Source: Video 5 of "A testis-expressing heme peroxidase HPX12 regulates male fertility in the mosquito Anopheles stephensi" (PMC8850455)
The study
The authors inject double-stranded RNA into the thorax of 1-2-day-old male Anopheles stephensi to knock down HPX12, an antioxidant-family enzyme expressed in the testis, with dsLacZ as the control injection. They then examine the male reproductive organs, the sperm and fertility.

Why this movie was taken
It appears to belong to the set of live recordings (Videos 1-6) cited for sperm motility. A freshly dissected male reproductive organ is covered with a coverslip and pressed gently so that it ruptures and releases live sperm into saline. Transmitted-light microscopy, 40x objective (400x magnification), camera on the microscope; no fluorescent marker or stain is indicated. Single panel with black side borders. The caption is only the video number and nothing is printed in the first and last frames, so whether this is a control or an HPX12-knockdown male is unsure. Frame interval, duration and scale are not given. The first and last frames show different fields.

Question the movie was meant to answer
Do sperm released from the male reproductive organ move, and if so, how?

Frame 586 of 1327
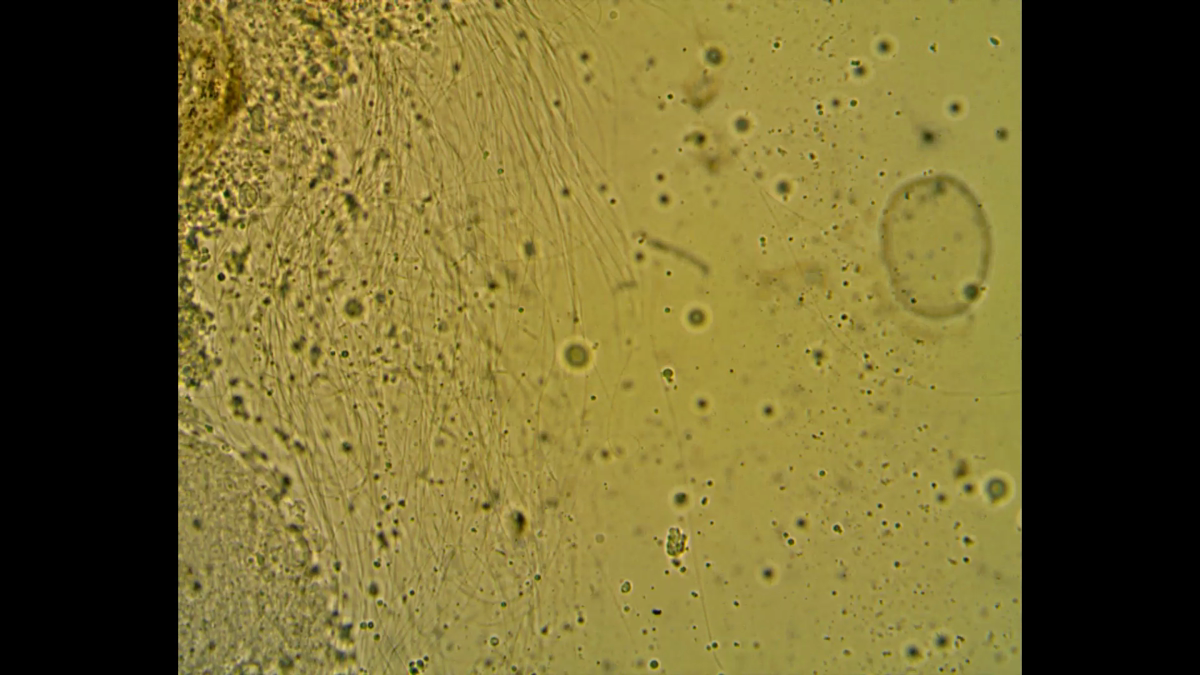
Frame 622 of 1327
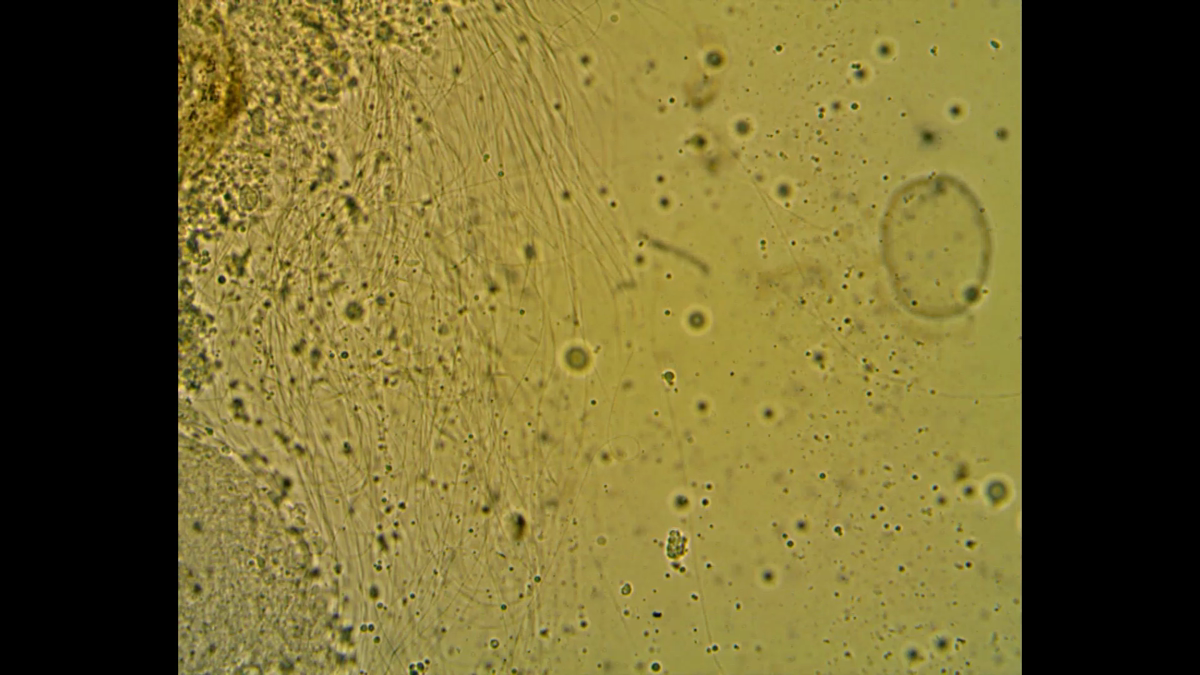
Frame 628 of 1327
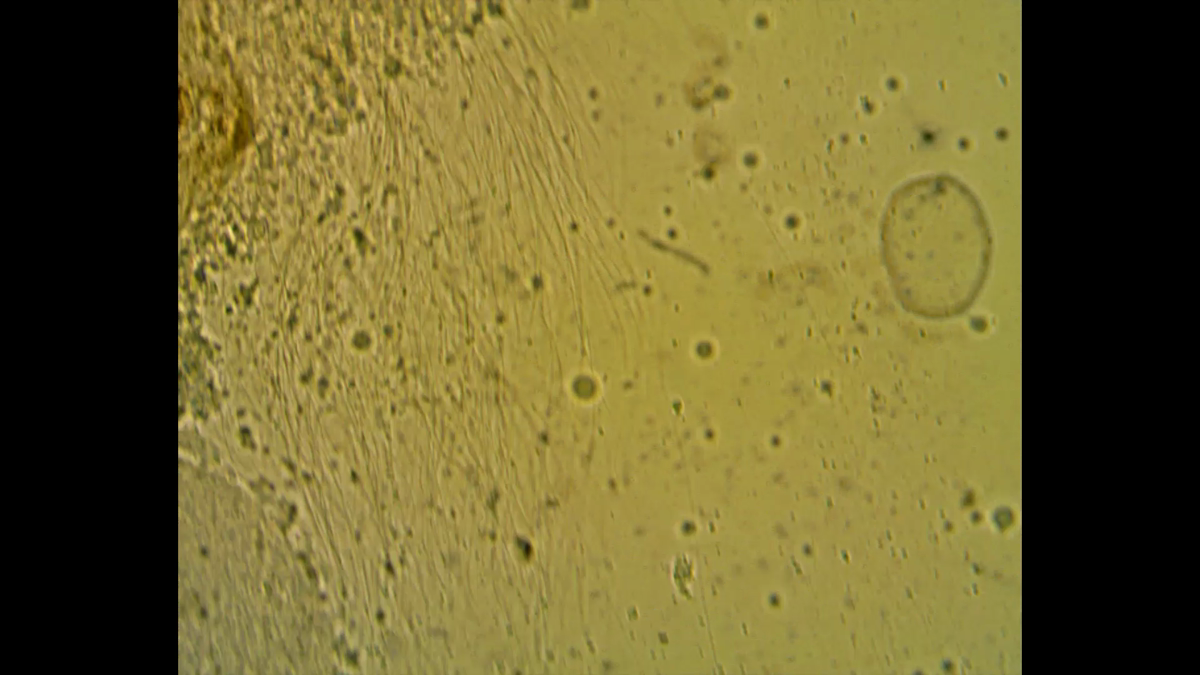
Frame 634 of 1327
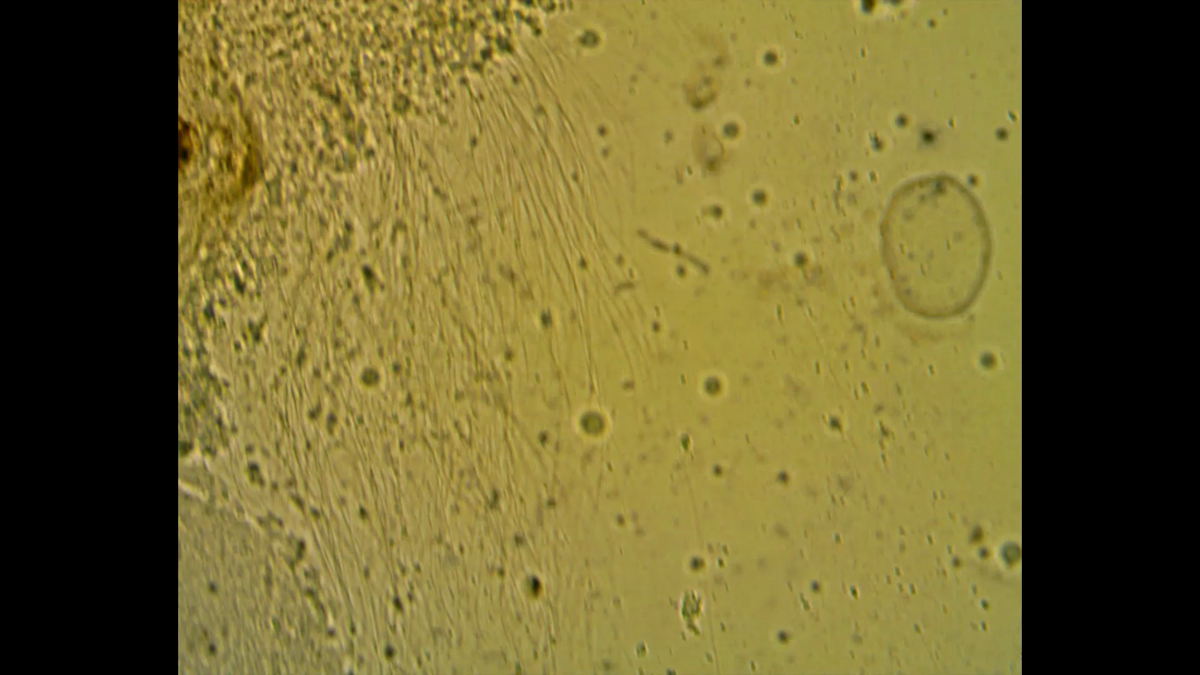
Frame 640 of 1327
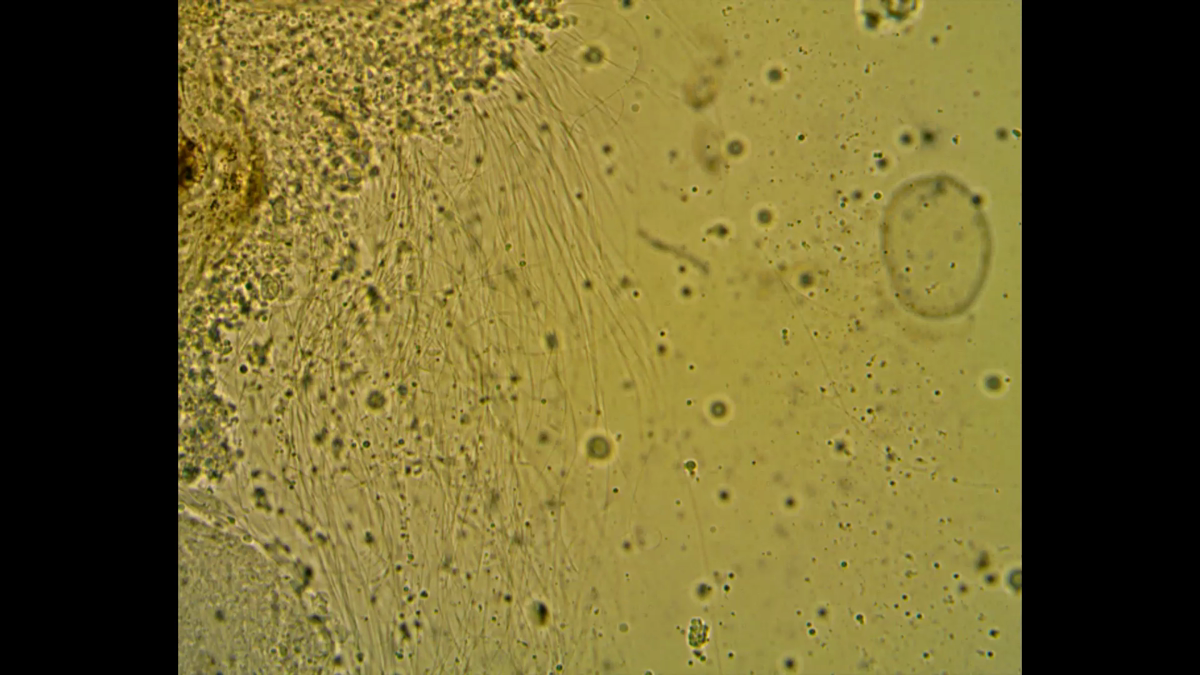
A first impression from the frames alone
One flagellum, or very few, bends repeatedly among quiescent neighbours. Seen: thin curved threads swing and form arcs and S-shapes over many images, while tails a short distance away keep their courses and focus is steady. Established: ATP-driven dyneins bend sperm axonemes. Inference: at least one axoneme is powered in saline shared with mostly still sperm, so a medium that is lethal to all sperm is unlikely. The difference may lie in activation state, energy, damage or sticking of individual cells. The outcome for a single sperm may therefore be closer to on-or-off than to uniformly weak, which matters for how a knockdown phenotype should be scored.

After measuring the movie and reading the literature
A few sperm tails move among still ones
In a burst mosquito testis, at least two or three hair-like sperm tails keep changing shape while the neighbouring tails that could be measured stay almost still; what makes them move was not tested.

What is missing comes first. No dye, fast imaging, per-sperm amplitude or arm label exists for this file, and the one test for a beat that could be run, a search for returning shapes, was negative.

The moving thread itself is real. After the stage settles (frame 688; repeated and refresh images removed), a thin tail beside the torn granular tissue passes through arcs and S-shapes. Image-to-image decorrelation is 0.0274 there against 0.0010-0.0020 in three still tail patches; an artificial wobble puts those three below about 0.2 pixel. Two of the six patches are intermediate (centre and lower left), with beads or a second moving thread, so 'all neighbours still' is too wide. Line maps show at least two and probably three active threads. At 886-910 a thread swings across the right-hand tails, which are also disturbed then; afterwards the first patch is about 18-fold quieter, and the free end creeps on to frame 1030. I did not track one thread's identity through this.

Two readings remain. Weak, intermittent self-powered movement fits the persistence and the separate places best (80%). Pulling by an unseen neighbour, or unwinding after the squash, also gives shapes that do not return, and is not excluded (about 17%).

Of five other movies, Video 3 clearly repeats the mixture; Videos 2, 4 and 6 show faint or no thread motion; Video 1 is confounded by tissue sway. The supplement lists control and silenced pairs. If the files alternate in that order, clear threads occur in 2 of 3 controls and 0 of 3 knockdowns. Arms are inferred, the count could arise by chance (0.2), and Video 6 has half the contrast, so no arm effect is claimed.

The biology is ordinary. Mosquito sperm are usually quiescent until signalled, Aedes sperm pass through dormancy and tangling, and the source itself cites weak motility before mixing with gland fluid. Uneven activation, damage or sticking would each give a few moving tails. The saline is not lethal to every sperm only if the movement is active. That a single sperm is on or off does not follow: nothing here measures classes of amplitude, and small or fast beating in the still tails is not excluded.

The paper compares arms by mean velocity with 30 sperm per group (Fig. 3D) and does not describe the mixture in one field in the parts read. What is left is a small point of method: a mean velocity cannot separate fewer moving sperm from slower ones. Blinded fast imaging with a viability dye would settle it.

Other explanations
1. Thread pulled by a neighbour or tissue, or elastic unwinding after the squash (about 17%). For: no recurrence, holds and shifts, swings out straighter, contact with the right fan. Against: separate threads move in different places over hundreds of frames; Video 3 similar.
2. Bead jiggling or local flow (2%). Against: fan falls ~18-fold while bead motion continues.
3. Drift, focus or compression (1%). Against: registration, refreshes removed, adjacent patches still.
4. Most 'still' tails beat too little or too fast to see: not excluded below ~0.2 px, for sampling-locked beats, or in the 2 of 6 intermediate and the bead-covered areas. This is the reader's own refuting condition and remains open.
5. Non-sperm filament: unlikely by appearance; width and length not measured.

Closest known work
PMC8850455 (source; passages and Figs 3, 4 opened): nearest. Same tissue and species; motile and immotile sperm compared between arms. Left over: mixture within one field, 2 of 6 movies seen.
PMC6898104 (opened, passages): Aedes aegypti sperm go from dormancy to rapid motility in the female; at 2 h moderately motile but tangled. Differs in species, organ and time course.
PMC9934393 (opened, passages): Culex; sperm usually quiescent until signalled; kinases alter motility. Differs: proteome, no mixed field.
PMC12059139 (abstract only): Drosophila kinase mutant with poor sperm motility; general relation.
Older Culex activation papers are cited by the source; not opened.

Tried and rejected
Raw temporal SD map: dominated by beads and drift. Row kymographs: hard to read. Recurrence search for a beat: none found. Active fraction: not countable because of beads. Frames 1232-1290: 10 images with drift 0.7-1.3 px, not used. Comparison across movies is qualitative: image steps differ, Video 6 has about half the contrast (7.2 vs 15.3) so faint motion there could be missed, and Videos 2 and 3 were scored by median rather than mean. Video 1 has the highest line-motion values (median 0.51 vs 0.37 here) but these include tissue sway. Six of ten searches run; no Anopheles mixed-field report found.

